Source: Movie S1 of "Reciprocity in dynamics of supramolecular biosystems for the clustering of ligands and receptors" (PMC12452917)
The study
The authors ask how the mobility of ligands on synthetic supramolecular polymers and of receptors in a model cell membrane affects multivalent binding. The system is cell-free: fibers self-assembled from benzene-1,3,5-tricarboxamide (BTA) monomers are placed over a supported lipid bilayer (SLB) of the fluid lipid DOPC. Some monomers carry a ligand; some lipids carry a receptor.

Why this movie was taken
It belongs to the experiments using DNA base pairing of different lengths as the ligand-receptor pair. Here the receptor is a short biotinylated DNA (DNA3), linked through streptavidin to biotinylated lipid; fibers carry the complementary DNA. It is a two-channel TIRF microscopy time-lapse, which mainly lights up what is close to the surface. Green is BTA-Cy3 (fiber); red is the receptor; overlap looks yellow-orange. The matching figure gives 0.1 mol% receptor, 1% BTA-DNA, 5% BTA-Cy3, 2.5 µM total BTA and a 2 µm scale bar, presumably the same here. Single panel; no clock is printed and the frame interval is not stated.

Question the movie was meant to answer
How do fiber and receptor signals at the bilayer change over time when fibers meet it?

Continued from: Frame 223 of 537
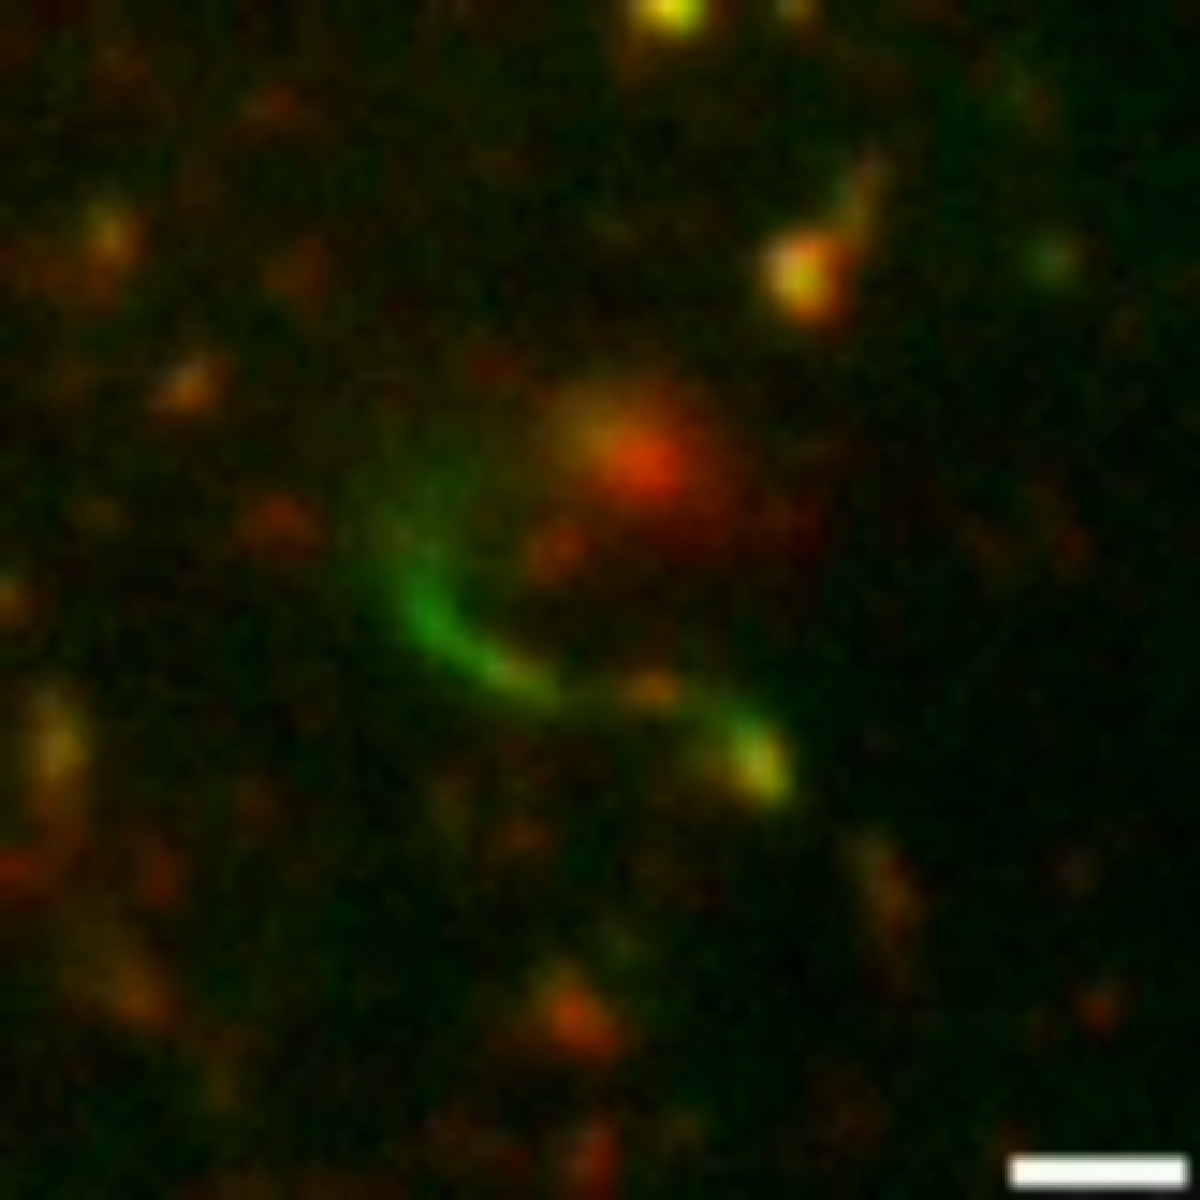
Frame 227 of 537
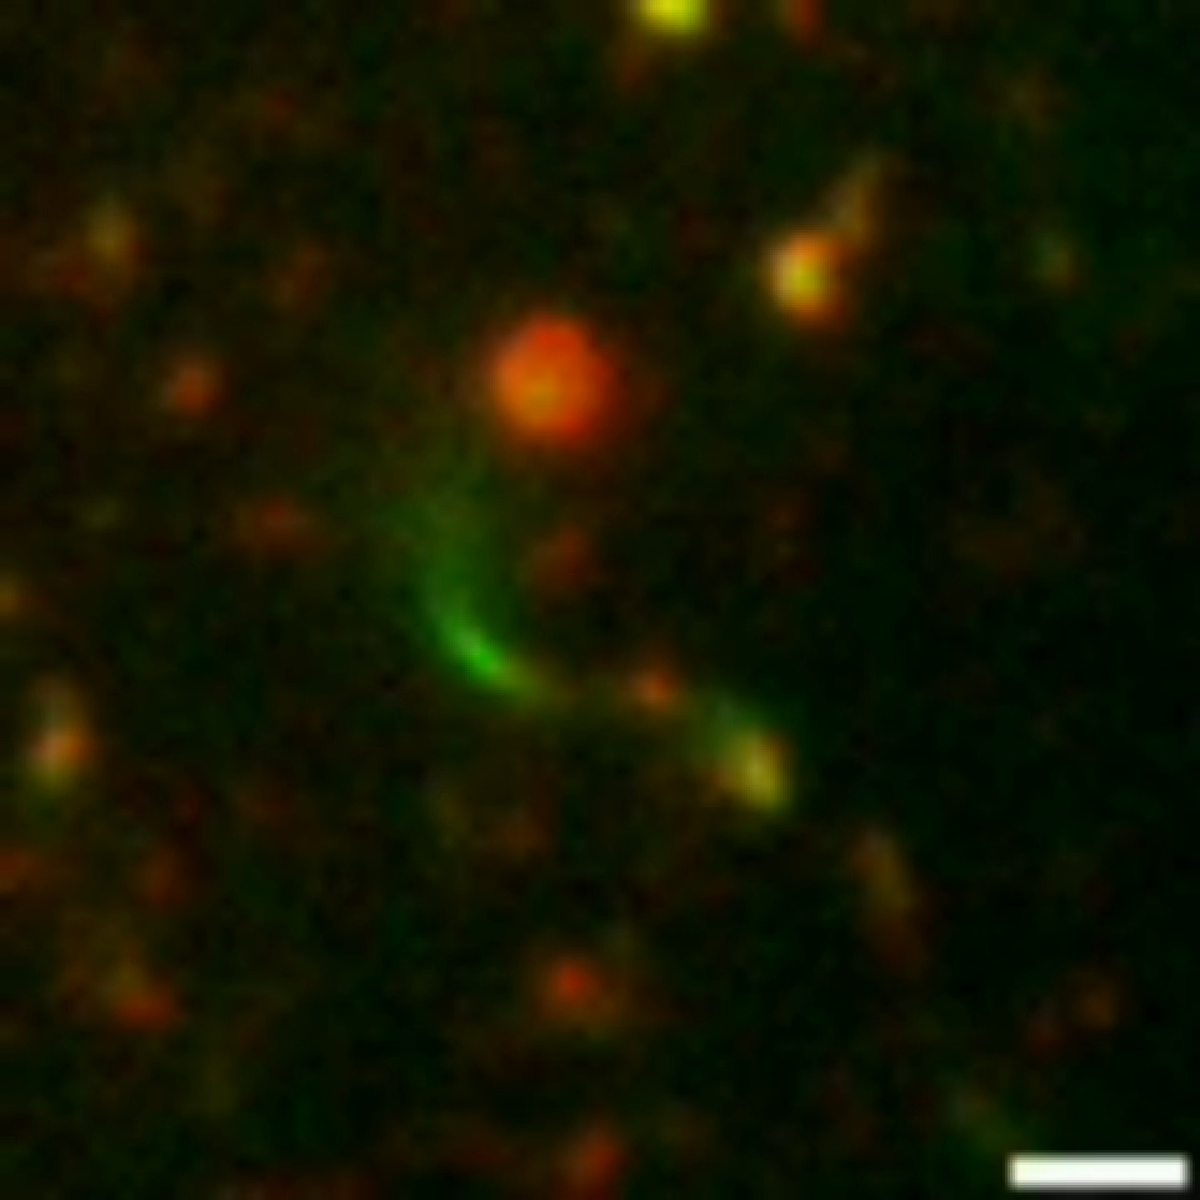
The fiber's free outer arm is now swinging beside the receptor-rich body, but lasting capture between them is not shown. The body sharpens into a round disc about 1.4 µm wide, jumps twice near the arm tip, and ends about 1.4 µm from where it began. Its shape and jumps favour a loose vesicle carrying DNA3 receptor, now closer to the membrane. The arm curves toward it, then fades outward; ligands on the arm could pair with its receptors, but neighbouring thermal motion would look the same. The body's stillness in the last two frames proves little, since they look like a repeated image.

A Cy3 cap briefly sits on the body's far side, roughly where the body appears next. Motion between channel exposures therefore explains the offset better than a fiber wrapped around it, though the Cy3 could be carried fiber or bleed-through.

The fiber's inner half stays pinned. Its bend brightens and shifts slightly inward without clear receptor gain, so the bend is not a rigid hinge.

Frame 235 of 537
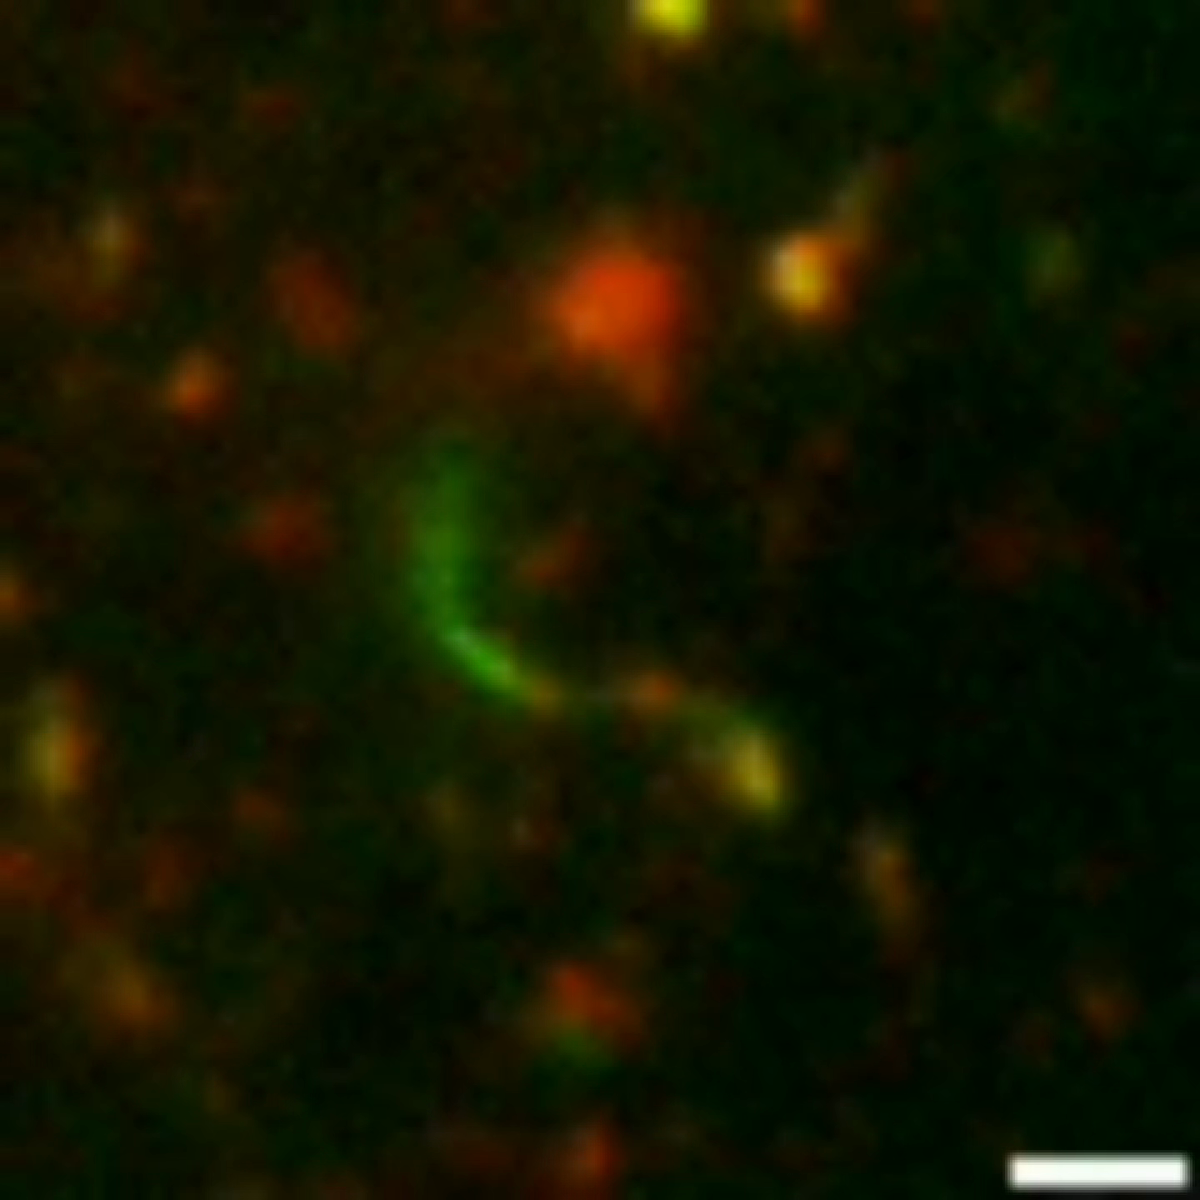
The receptor-rich body drifts away while the fiber's free arm stays behind, so lasting DNA capture between them now looks unlikely. The body wanders about 1.1 µm from its starting place, with a brief step back, and the arm tip does not follow. Its round outline gains a small lobe, broadens, then draws into a short tail. This suggests a deformable vesicle or a loose cluster of several, although a second receptor patch beside it would look similar. The Cy3 rim again tends to lie where the body appears next, supporting motion between channel exposures over attached fiber.

The arm comes closer to the membrane and sharpens into a nearly straight length of about 2 µm, then blurs toward its tip. That reversible approach fits thermal bending rather than new binding, since no receptor gathers along it. The inner half keeps its course and receptor-marked contacts, with a weak receptor signal still ending just before the bend; multivalent binding therefore holds there without clearly advancing.

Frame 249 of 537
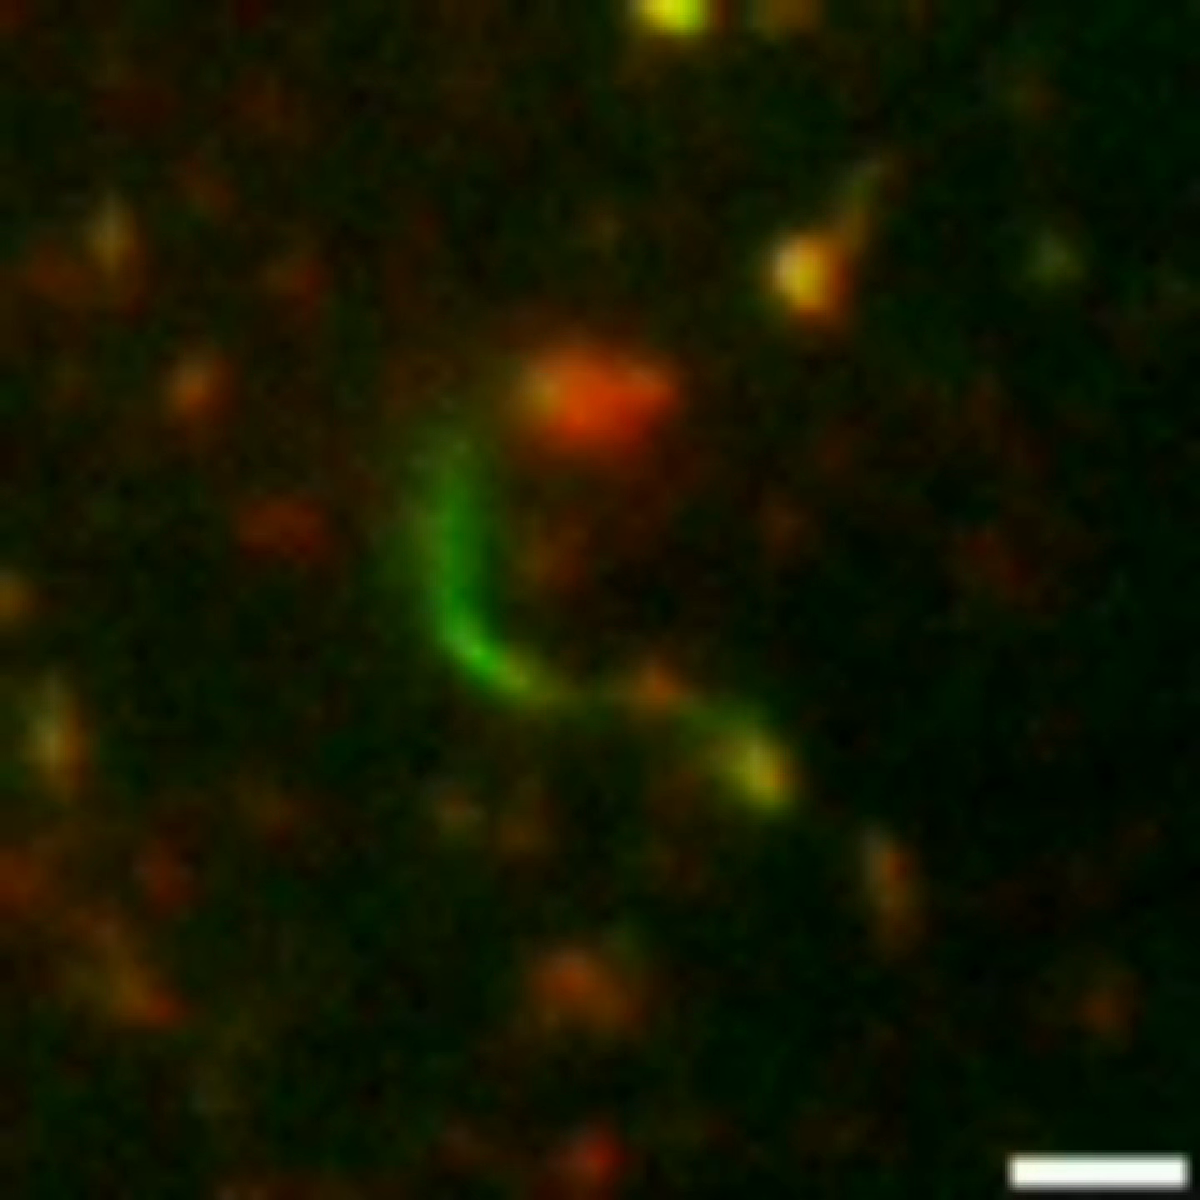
The receptor-rich body wanders between two fibers without being captured by either, so its approaches look like chance encounters rather than pulling by DNA pairing. It dims to a small spot, brightens as an elongated patch almost touching the receptor-rich compact fiber spot, then retreats and comes back toward the free arm's tip, ending flattened about 1.1 µm from where it started. The compact spot keeps its place and brightness. Perhaps its ligands are already occupied, or the body passes too high above the membrane. The body's fading and changing outline still suit a deformable vesicle or loose cluster rising, sinking and turning in the evanescent field.

The long fiber's arm blurs and swings outward, then returns as a smooth curve of about 2.5 µm. It stays Cy3 only, even with the body beside its tip, so this is probably thermal bending. The inner half keeps its contacts and S-shaped course; slight receptor variation near the bend is within flicker, so binding has not clearly advanced.

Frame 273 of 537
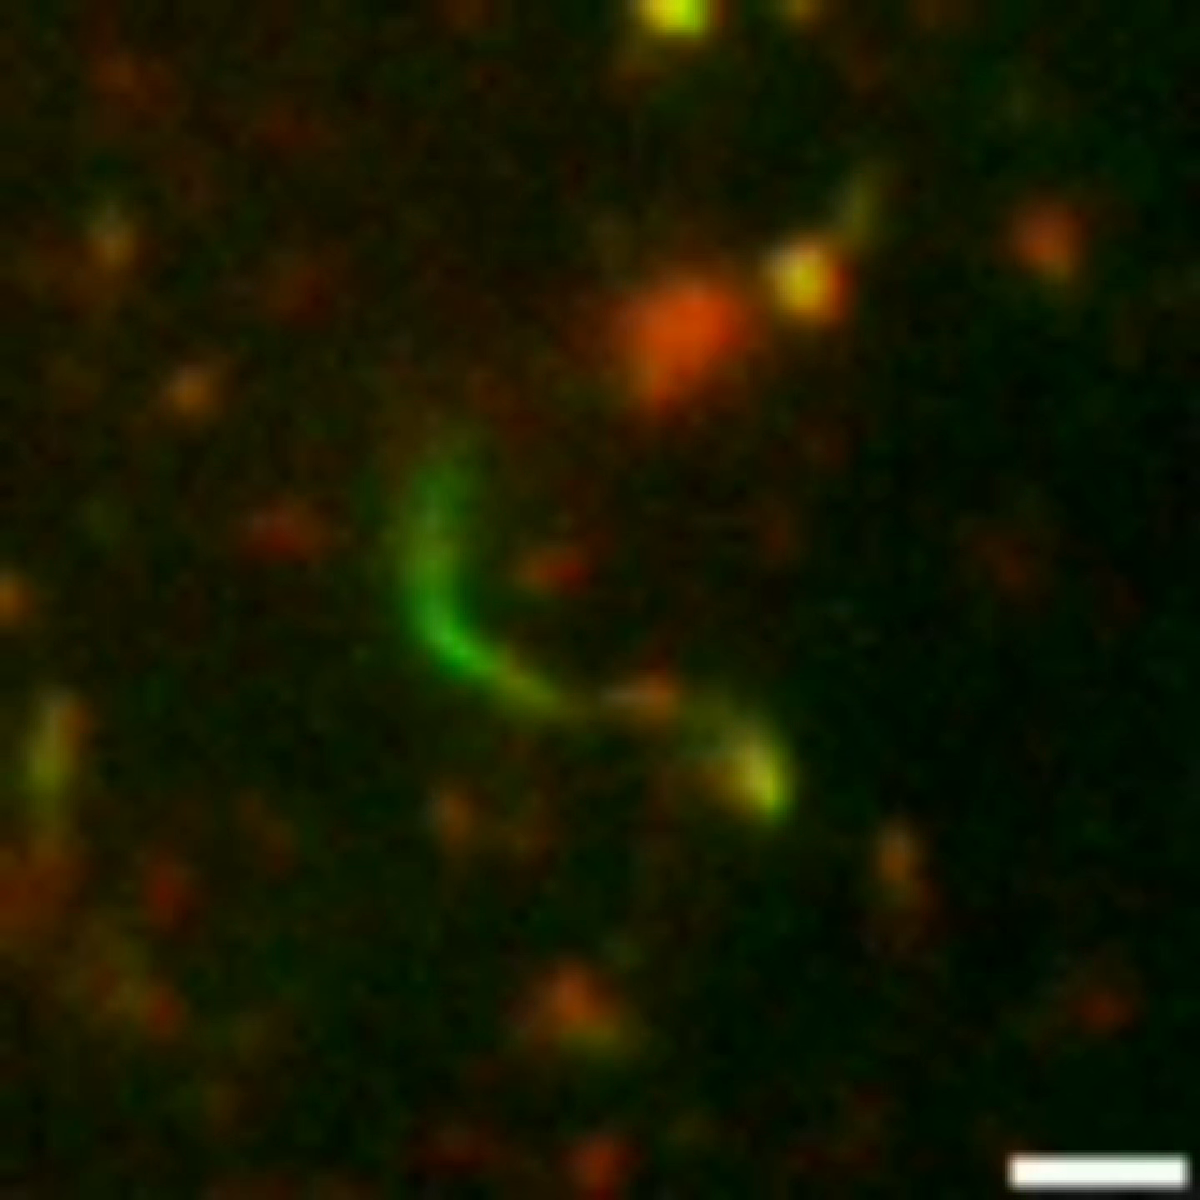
The long fiber's outer arm keeps landing and lifting from its pinned inner half, and binding does not yet advance past the bend. The arm first lies sharp and nearly straight for about 2 µm, then its tip lifts into haze again, comes down briefly and lifts once more. The bend rocks outward by less than 0.2 µm and back. Receptor marks the stretch just before the bend as before, but at the bend itself it does not rise. Each landing is therefore probably too short for enough DNA3 duplexes to form there, so closeness alone is not enough. Contacts on the inner half keep holding, which leaves the ligands around the bend near the bilayer and able to try again.

The receptor-rich body almost touches the arm tip, then moves about 1.6 µm to sit beside the compact fiber spot, again without clear capture by the arm. A receptor spot also appears in the last frame at a small, previously Cy3-only patch; this could be recruitment or a passing aggregate.

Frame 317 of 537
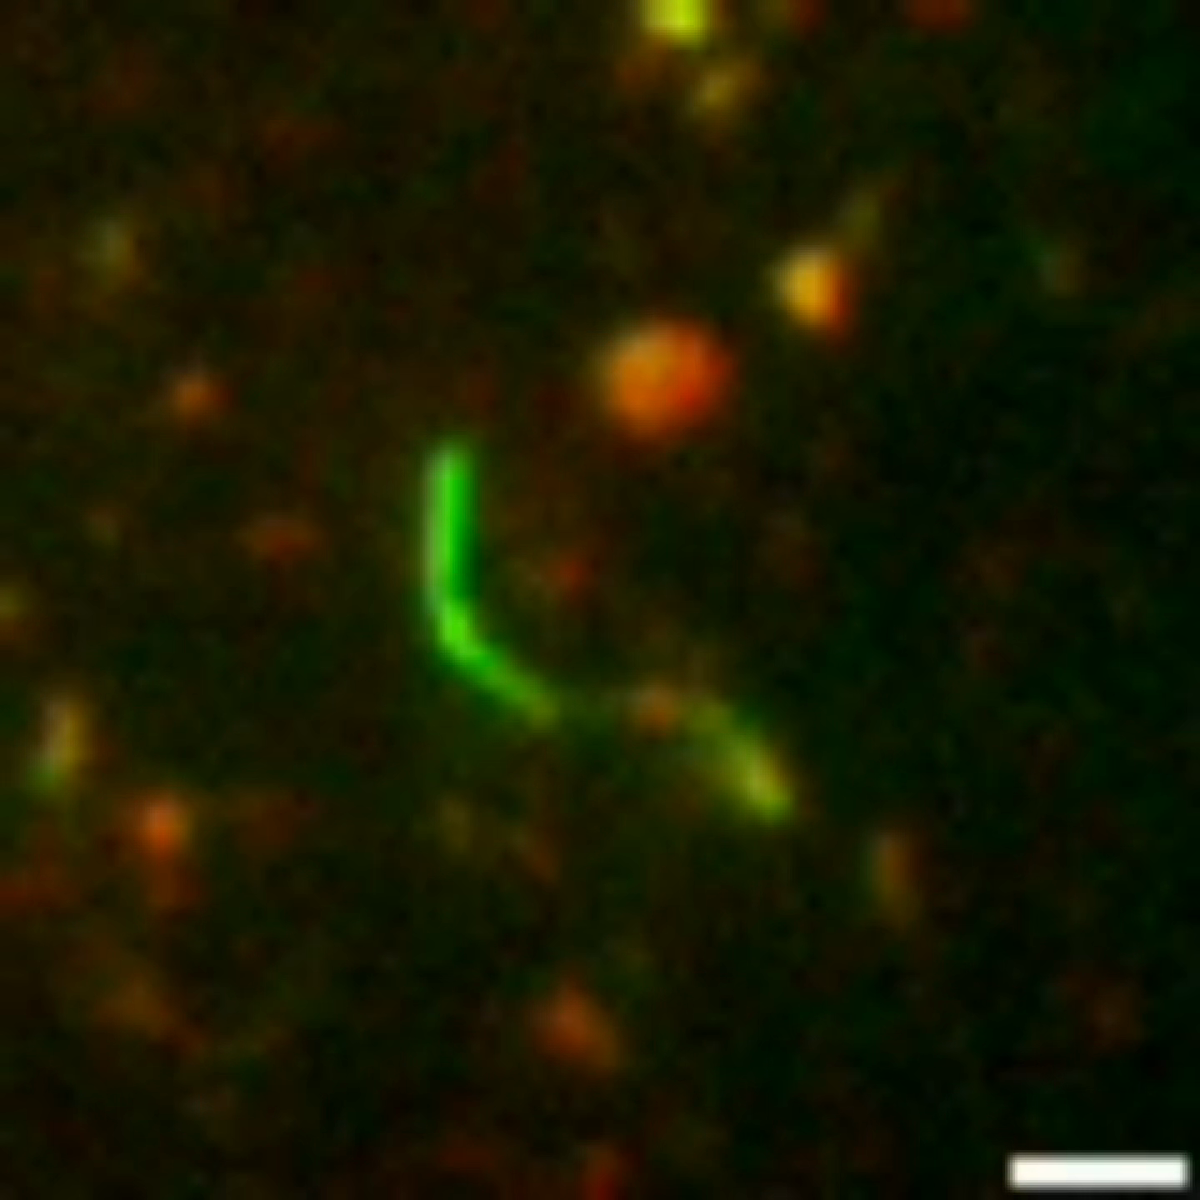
The long fiber's outer arm comes down beside the bilayer and stays there, shortly after a new receptor contact appears at its bend. At the start of the interval receptor at the bend about doubles within two or three frames and holds, while receptor elsewhere along the fiber does not change. About ten frames later the arm stops swinging into haze: its apparent width falls from about 1 to 0.6 µm, and it lies crisp nearly to its tip over about 2 µm. This order is what zippering would produce, with a new group of duplexes at the bend shortening the free arm and keeping its next ligands close. A mobile receptor cluster drifting under the bend, followed by chance quietening, would look similar. The arm beyond the bend gathers no clear receptor, so duplexes too few to see, or confinement by the new anchor, must hold it down. The inner contacts persist.

The receptor-rich body becomes a round disc and now stays within roughly half a micrometre, so it may have settled on the surface. Its Cy3 rises by nearly half while its receptor barely changes, which bleed-through alone explains poorly; it may carry fiber material. The receptor at the small Cy3 patch has gone, favouring a passing aggregate over recruitment.

